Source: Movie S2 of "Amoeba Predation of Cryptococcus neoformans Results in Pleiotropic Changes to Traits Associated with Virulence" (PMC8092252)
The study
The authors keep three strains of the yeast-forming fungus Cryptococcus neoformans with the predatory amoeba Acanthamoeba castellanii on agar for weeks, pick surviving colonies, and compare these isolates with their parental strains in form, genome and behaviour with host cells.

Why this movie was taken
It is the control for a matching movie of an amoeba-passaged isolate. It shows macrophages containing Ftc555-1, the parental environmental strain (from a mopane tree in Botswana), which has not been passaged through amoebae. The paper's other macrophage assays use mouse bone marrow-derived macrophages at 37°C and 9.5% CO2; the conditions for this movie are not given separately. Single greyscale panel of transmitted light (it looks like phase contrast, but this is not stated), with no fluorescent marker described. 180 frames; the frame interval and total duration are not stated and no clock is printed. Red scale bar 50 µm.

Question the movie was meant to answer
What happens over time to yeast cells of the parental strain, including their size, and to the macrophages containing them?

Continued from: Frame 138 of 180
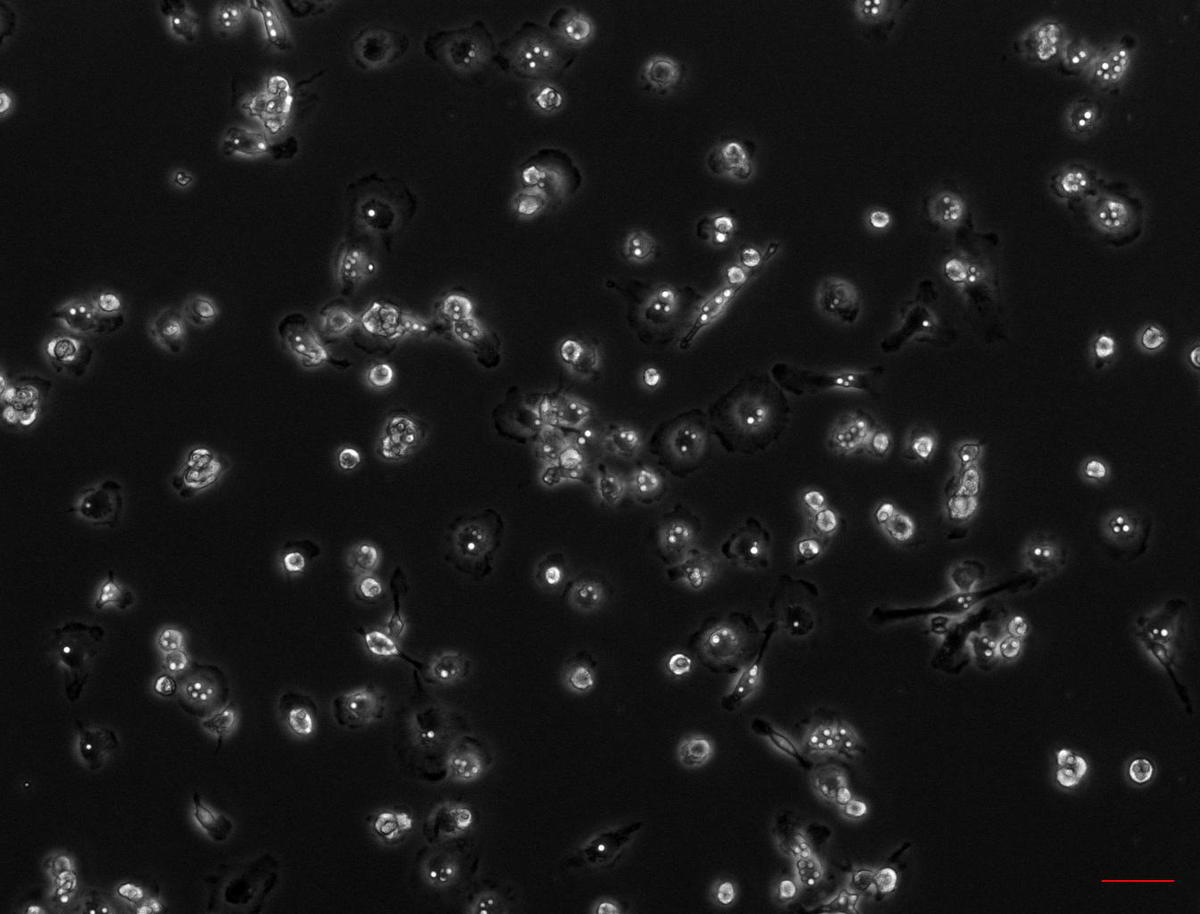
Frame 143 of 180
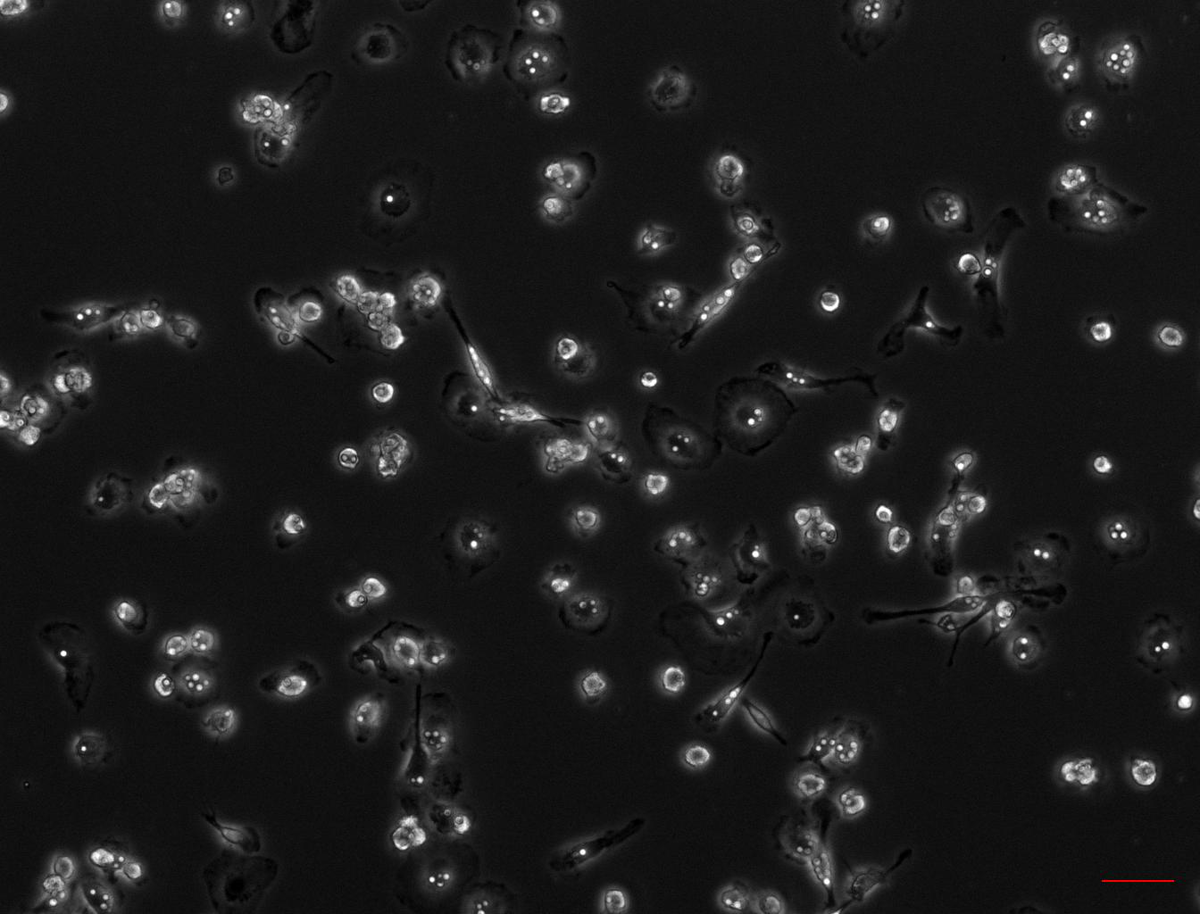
A polarity reversal now turns into travel, so the parental yeast still move as passive cargo. Right of centre, the three-yeast host shifts its body about 30 µm toward the new front, fairly steadily across frames 139–143, and its old front thins into a tail with a small foot.

The small body that lay at its host's margin is gone from there by frame 139, as the host rounds up with about six bodies together. The host therefore kept or regained it, and this was not a completed escape.

Another host pulls away from the cluster left of centre by frame 139 and stretches into a spindle with its yeast in file. Its tail stays attached at the departure point while the body crawls to a flat cell at the central cluster, where a second spindle emerges. This again fits slow rear release.

At lower left, a thin dark macrophage beside a bright spindle branches, then spreads as a veil by frame 143, and the spindle rounds up. Branching suggests several competing protrusions.

The compact group left of centre loosens into separate round bodies over a flat sheet, so overlapping cells probably explain part of its crowding. A flat lower-left host keeps its four yeast near 4 µm. I see no definite budding, enlargement, expulsion or lysis.

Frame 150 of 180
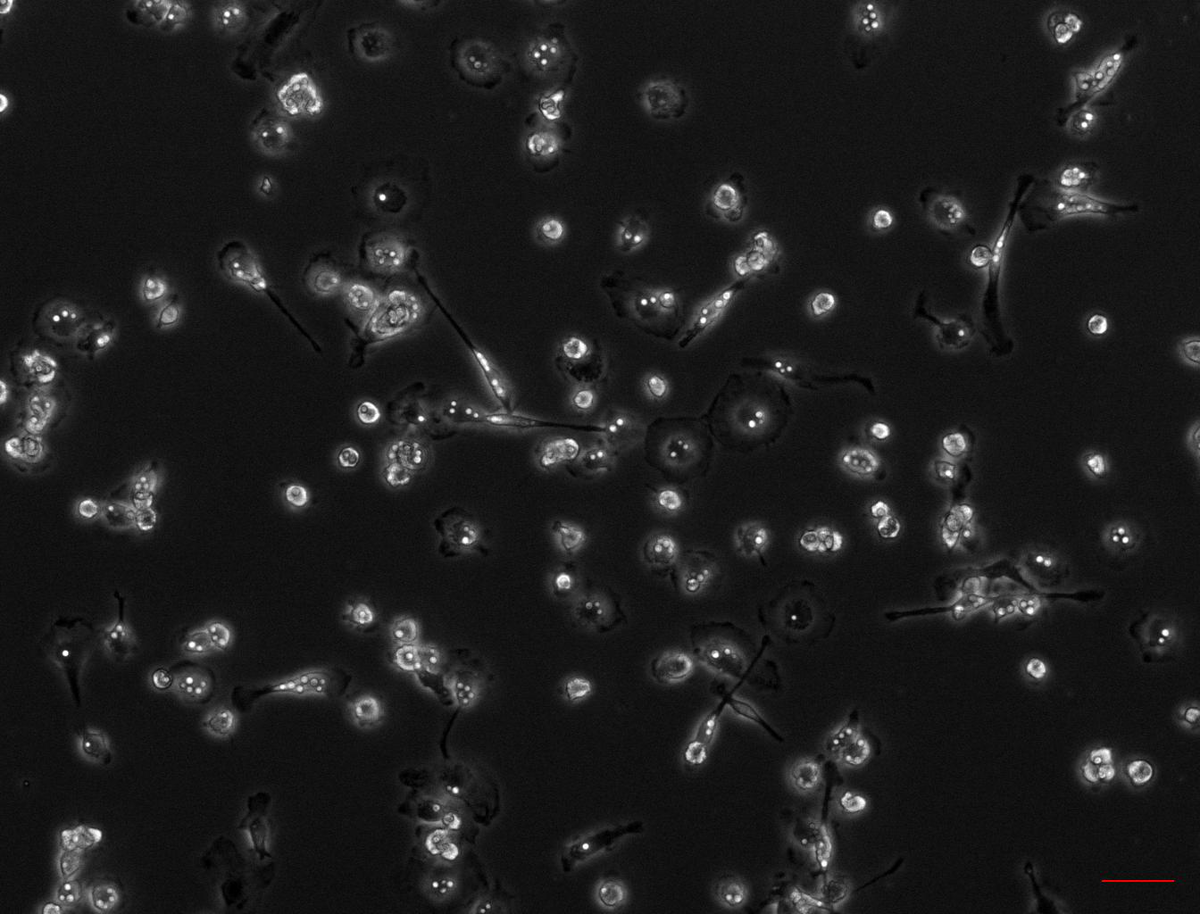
The macrophages still convert quickly from rounded to crawling forms. The upper-right host stretches into a spindle by about frame 147 and lays its roughly five yeast in file. A compact lower-left host elongates likewise, showing about five small yeast behind a broad front, so the crowding there was mainly packing, not fresh growth.

The spindle that left the upper-left cluster moves roughly 35 µm away behind a broad lamella. Its tail lengthens because the tip slides only slightly, again suggesting slow rear release. Nearby, a chain of touching cells breaks up and its leading spindle flattens. The reversed three-yeast host right of centre has nearly stalled, so that travel was a short burst.

The group left of centre that had loosened gathers again into a large, compact body with one rimmed round structure nested inside another outline. Because it follows directly from several touching cells at frames 144–146, clustering or one macrophage lying over or inside another fits better than yeast growth; vacuoles remain possible. Clear yeast stay about 4 µm across, with no definite budding, enlargement, expulsion or lysis.

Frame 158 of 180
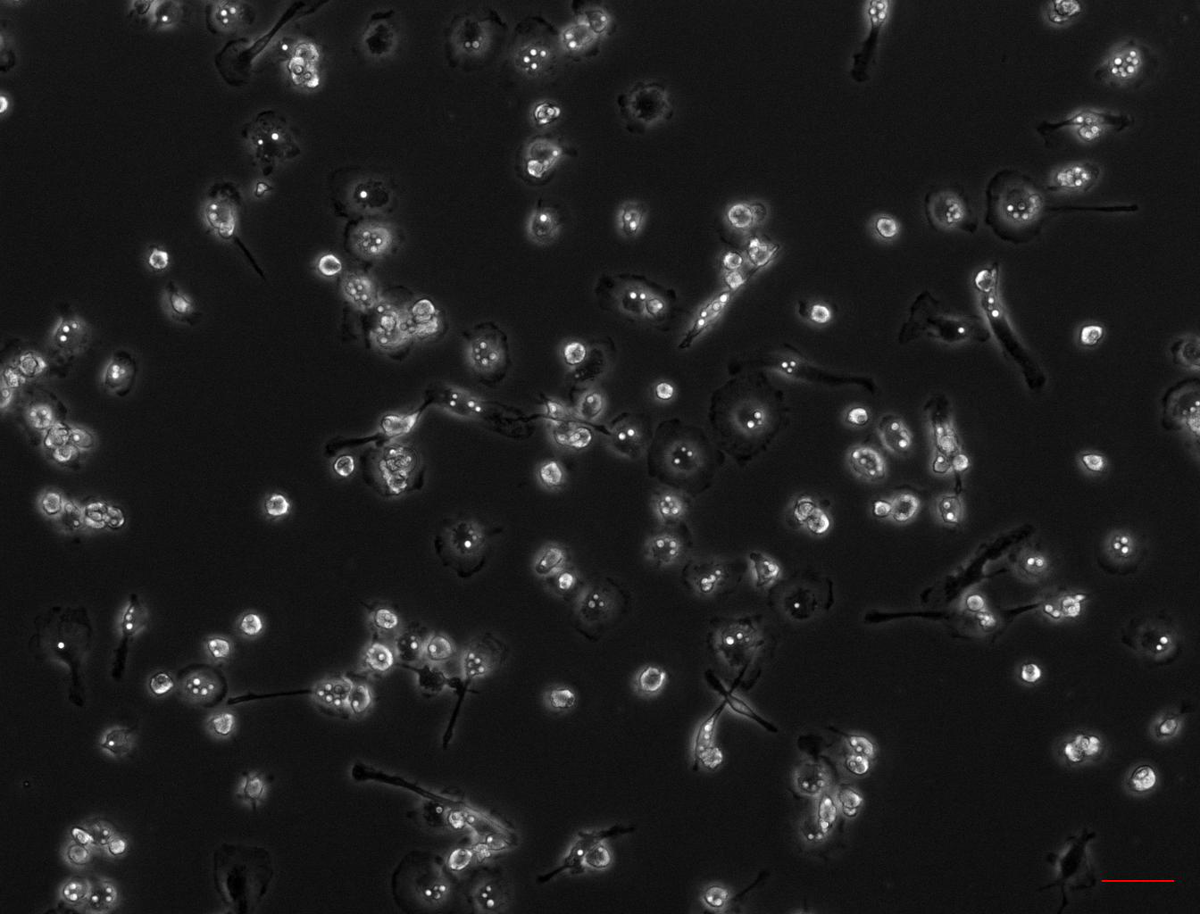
The macrophages keep letting go of their rears and reversing direction, so the parental yeast still do not paralyse them. The spindle heading away at upper left finally frees its tail tip, and the tail recoils from about 65 to 20 µm in the single frame between 152 and 153, while the body keeps advancing and begins to draw out a new one. At lower left, the broad end that I read as a front proves temporary: it thins into a tail with its tip in place as the yeast-filled body moves about 20–25 µm the other way, up to infected neighbours. On the right, a host crawls off its own fixed tail and flattens into a broad disc, showing about four yeast.

The upper-right host contracts its file of about five yeast back into a rosette without a clear rise in number. The long-standing crowded body left of centre displays about eight or more rimmed bodies within what looks like a single skirt. It grew from several infected hosts, so this could be tight overlap or merged cells rather than one cell whose yeast multiplied, and vacuoles cannot be excluded. Clear yeast remain about 4 µm across, with no definite budding, enlargement, expulsion or lysis.

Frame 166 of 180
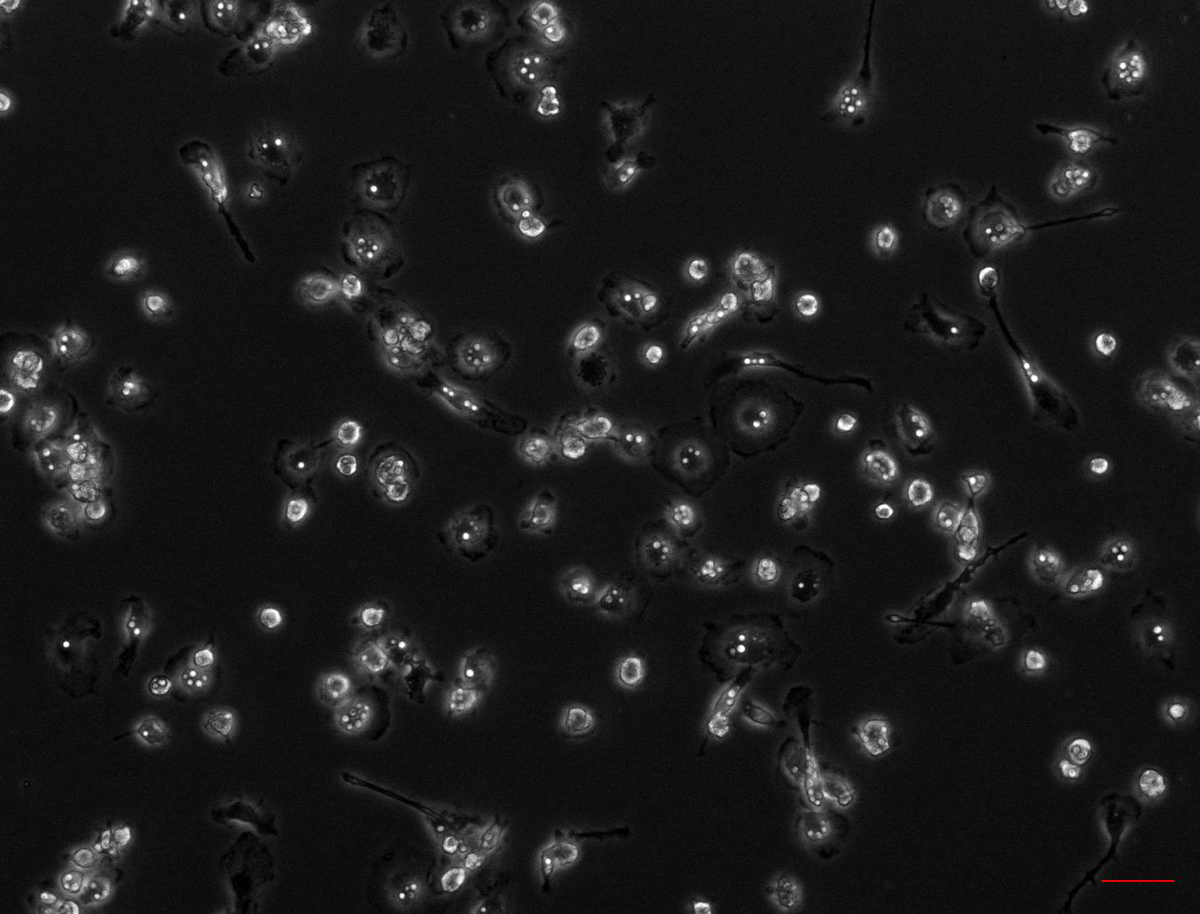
The yeast-laden macrophages now turn extended processes into net travel, so their phagosomes are pulled along behind a working front. At the top right of centre, a host whose yeast sat at one end moves its body some 60 µm toward the opposite lamella, trailing a tail and showing about five yeast. On the right, another carries its file of yeast roughly 50 µm away from a stationary round cell, leaving a thin tail there. Tail adhesion or cell-cell attachment could hold that end.

Release varies: a lower-left host loses its long tail between frames 159 and 161 and spreads out, whereas the disc at upper right stays tethered as it contracts. The lone spindle, stationary for so long, begins to change: its far process withdraws by about frame 165 among the round cells crowding that end, while its four yeast stay in file.

The reversed host right of centre lines its three yeast up again, with no change in number. The crowded body left of centre neither bursts nor clearly gains contents. Traceable yeast stay about 4 µm across, with no definite budding, enlargement or expulsion.

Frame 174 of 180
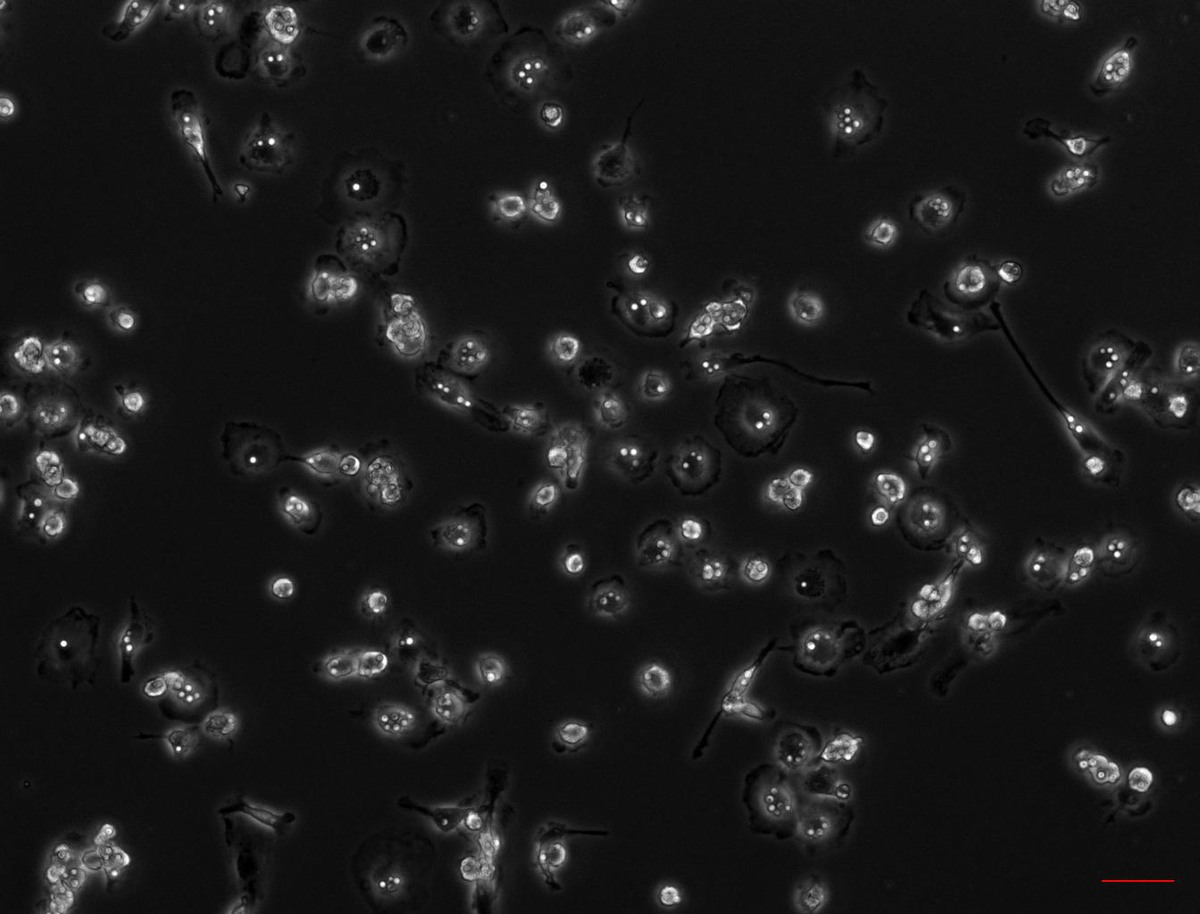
The lone spindle, nearly still since the start, finally contracts, so its adhesions were lasting but not permanent. It shortens from about frame 167, and by frames 171–174 it forms a tight, lobed group with the round cells that had gathered at its end. Its four yeast can no longer be counted there, which shows how crowding arises by packing alone.

Other macrophages pull yeast forward against fixed rear anchors, and one case separates two kinds of anchor. On the right, a yeast-bearing host advances about 45 µm, but its tail tip stays behind as the round cell beside it shifts away around frame 170. Substrate adhesion therefore looks likelier than attachment to that cell. The three-yeast host near the centre similarly moves some 30 µm from its fixed tail tip.

Release leads to different outcomes. The disc at upper right loses its tether by about frame 168, then shifts and contracts, whereas the top host loses its tail by about frame 172 and spreads flat around about five yeast. A flat two-yeast host below centre repolarises and travels about 50 µm. A bright round cell flattens by frame 169, showing about three yeast. Another, at lower right, becomes compact and uniformly bright; contraction or early death are both possible.

The crowded body left of centre loses its skirt without bursting. Traceable yeast stay about 4 µm across, with no definite budding, enlargement, expulsion or lysis.

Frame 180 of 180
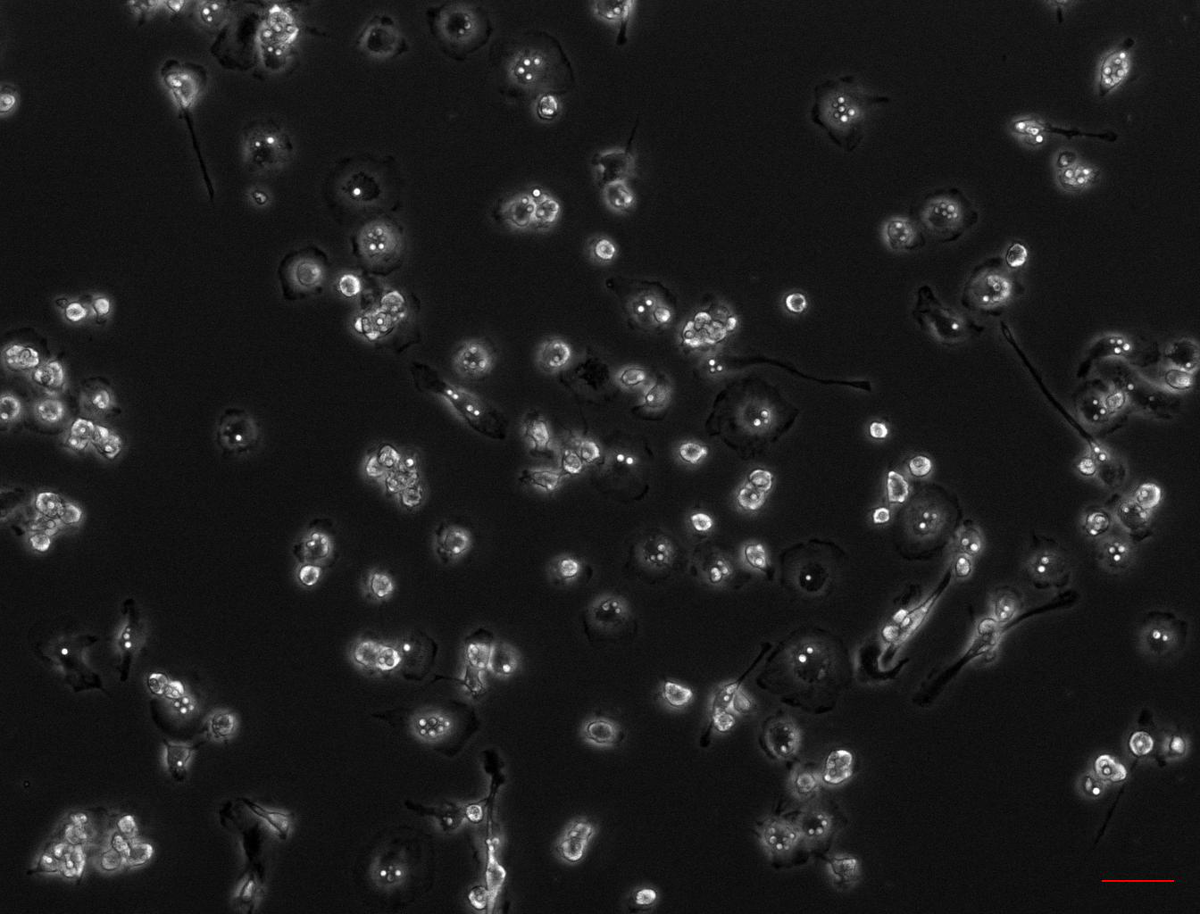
The macrophages are still motile at the end of the movie, so the parental yeast have not disabled most of them. The uniformly bright cell at lower right flattens by frame 175, rounds again and then moves down beside a neighbour, so contraction was the right reading and early death the wrong one. At upper left, a host pulls its yeast-bearing body about 30 µm from a nearly fixed tail tip. At upper right, another shifts its body into its former front and leaves a tail behind. A flat host in the lower right half spreads much wider while its two bright yeast stay the same size. The crowded body left of centre is joined by a neighbouring spindle, so overlap adds to its contents, and the group that swallowed up the lone spindle stays tightly packed.

Across the movie, yeast in clear hosts stay about 3–5 µm across, with no definite budding, giant cells, completed expulsion or host lysis. One flat host near the right edge still has just two yeast, about 4 and 3 µm, as it had near the start. That fits restrained or slow growth, or yeast already killed but intact, which contrast alone cannot tell. Crowded hosts remain unresolved, and without a frame interval I cannot give rates.

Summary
The parental yeast ride as phagosome cargo inside macrophages that keep crawling, while the hosts neither visibly kill nor clear the fungus. At frame 1 uptake was nearly complete, with most hosts holding one to about seven bodies of roughly 3–5 µm. One host drew a yeast in from the tip of a long process, about 50 µm away, by frame 10. The one clearly free yeast was overrun and left behind at frames 28–34, bound by a second macrophage at frame 66, and taken up around frames 74–75.

Hosts repeatedly extended, polarised, retracted and rounded. They dragged yeast into single file in narrow bodies and let them regroup when spread. Rears released slowly (frames 104–108) or within a single frame (59–60, 152–153). Polarity reversed by frame 138 and became travel across frames 139–143. Rounded hosts often respread (frames 102, 110, 169), so rounding was often reversible.

By frame 180 tight groups packed with rimmed bodies were more conspicuous than at the start. Those I could trace formed when infected hosts drew together: one left of centre from hosts stacked by frame 61, another when the lone spindle contracted among its neighbours at frames 167–174. Actin and myosin probably drive the shape changes, and phagosomal restraint may hold back growth, but neither was reported here.

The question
The movie answers this partly. Yeast in clear hosts stayed about 3–5 µm across without clear budding. One flat host near the right edge held two yeast of about 4 and 3 µm from near the start to frame 180, and the lone spindle kept four until it contracted. I saw no giant cells, completed expulsion or host lysis, and most hosts remained motile at frame 180. The nearest thing to an escape was a body at its host's margin at frames 135–138, which was kept or regained by frame 139. In the matching movie of isolate F4, marked yeast reach roughly 7–11 µm, and I found nothing like them in the parental strain's clear hosts.

The evidence favours traceable, well-spread hosts. Crowded groups contain larger rimmed bodies that could be vacuoles, small rounded macrophages or some multiplied yeast, so growth or enlargement there cannot be excluded. Contrast alone cannot tell restrained yeast from dead, intact ones. With no frame interval, absence of budding cannot be turned into a growth rate.

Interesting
1. Crowded groups become more prominent (frames 1, 143, 180). Tracing favours infected macrophages aggregating, but yeast could still multiply where they are hardest to count. I am confident of the crowding and of aggregation in two cases, not of the rest. Labelled yeast, a host membrane dye and confocal z-stacks, with uninfected controls, would separate these.

2. Rear release comes in slow and fast forms (frames 104–108 against 152–153), tips stay fixed after neighbours leave (frames 96, 170), and one broken tether left a fragment behind (frame 60). Substrate adhesion is probable, but any effect of yeast load is unknown. Measure tail lifetime against yeast number, image paxillin or talin, and inhibit myosin II.

3. The free yeast was overrun without uptake by one macrophage, then bound for about eight frames and engulfed by another. Chance, binding strength or a difference between macrophages could explain this; confidence is low from one yeast. Vary opsonin and capsule staining, and score contacts that end in uptake.

